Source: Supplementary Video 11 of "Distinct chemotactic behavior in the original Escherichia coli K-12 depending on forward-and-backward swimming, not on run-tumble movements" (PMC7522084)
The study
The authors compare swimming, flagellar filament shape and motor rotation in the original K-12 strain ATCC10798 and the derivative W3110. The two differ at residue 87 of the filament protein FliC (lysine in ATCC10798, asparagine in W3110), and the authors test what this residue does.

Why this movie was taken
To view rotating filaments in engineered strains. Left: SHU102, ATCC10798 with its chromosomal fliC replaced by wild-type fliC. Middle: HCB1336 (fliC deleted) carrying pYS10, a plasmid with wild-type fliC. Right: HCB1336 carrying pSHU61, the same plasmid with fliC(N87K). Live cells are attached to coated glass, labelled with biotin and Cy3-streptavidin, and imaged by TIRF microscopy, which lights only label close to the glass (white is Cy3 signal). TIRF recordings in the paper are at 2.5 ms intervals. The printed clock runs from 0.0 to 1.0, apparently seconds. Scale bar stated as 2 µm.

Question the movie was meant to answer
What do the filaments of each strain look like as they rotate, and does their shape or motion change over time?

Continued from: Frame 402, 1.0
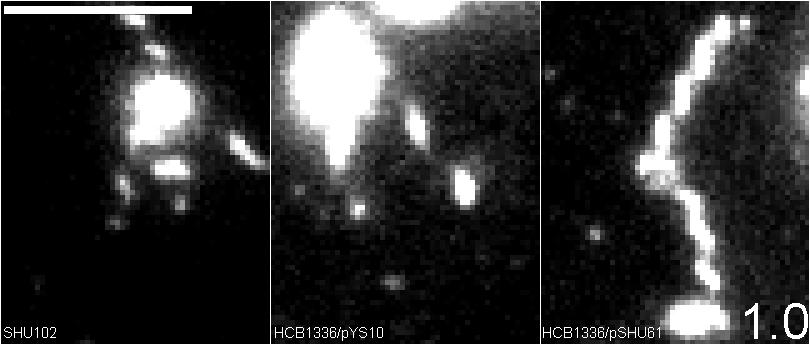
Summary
Each E. coli cell drives several flagella, with a rotary motor turning a flexible hook and a helical filament of FliC. TIRF lights one segment per turn, so rotation appears as segments moving along the filament axis, readable here at 2.5 ms per frame. Wild-type FliC filaments began as widely spaced, left-handed normal helices. Their waves ran away from the cell at about 70–75 and 85 turns per second in HCB1336/pYS10 and mostly 90–120 in SHU102, meaning counterclockwise rotation.

In SHU102 a third, short-pitch filament with the opposite slant appeared near 0.43, sending waves outward and so turning clockwise. The first normal row reversed near 0.52 and the second near 0.55, their turns now moving toward the cell. The first then left the lit layer. The second kept its normal form until about 0.63, passed through loops, and two short-pitch rows lay side by side from 0.7 to 1.0, both turning clockwise. HCB1336/pYS10 filaments kept their form throughout. N87K showed two short-pitch filaments meeting at a small ring-like body, probably their cell, with waves converging on it at about 150 and 80 turns per second.

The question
The movie largely answers. Wild-type FliC, from chromosome or plasmid, builds widely spaced left-handed helices (0.1–0.5), whereas N87K has turns just over half as far apart with the opposite slant, a right-handed, probably curly form (0.0–1.0). Shape changes only in SHU102 (compare 0.5 with 1.0), after visible motor reversal, so wild-type protein can adopt both kinds of form. Direction is readable: outward on normal helices, inward just after reversal, outward again on the short-pitch helices. If the ring-like body is the cell, N87K waves run inward, as they do in the study's ATCC10798 recording, fitting counterclockwise rotation of right-handed helices, which would pull rather than push. The printed bar is probably nearer 5 µm, by the camera scale of the study's other TIRF movies, giving pitches near 2.1 and 1.1 µm. One field per strain cannot establish frequency.

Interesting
First, reversal and change of form are separate steps. The second SHU102 row turned clockwise as a left-handed helix for about 80 ms before loops appeared. I am confident of the reversal, but less sure which later row it became, because filaments overlapped. Sparse labelling would settle this.

Second, two SHU102 motors reversed within about 0.03 s, after a third was already clockwise. Shared CheY-P fluctuations are known to correlate a cell's flagella (PMC3917375), but nothing here reports CheY-P. Recording many cells with and without cheY would test it. HCB1336's ability to switch should also be checked before comparing stability.

Third, N87K resembles the faster changed SHU102 row in repeat, slant and speed, yet its probable rotation is opposite. Lysine may make a curly form stable under counterclockwise torque that asparagine FliC takes only under clockwise torque. Calibrated pitch and handedness of detached filaments would test whether torque is needed.

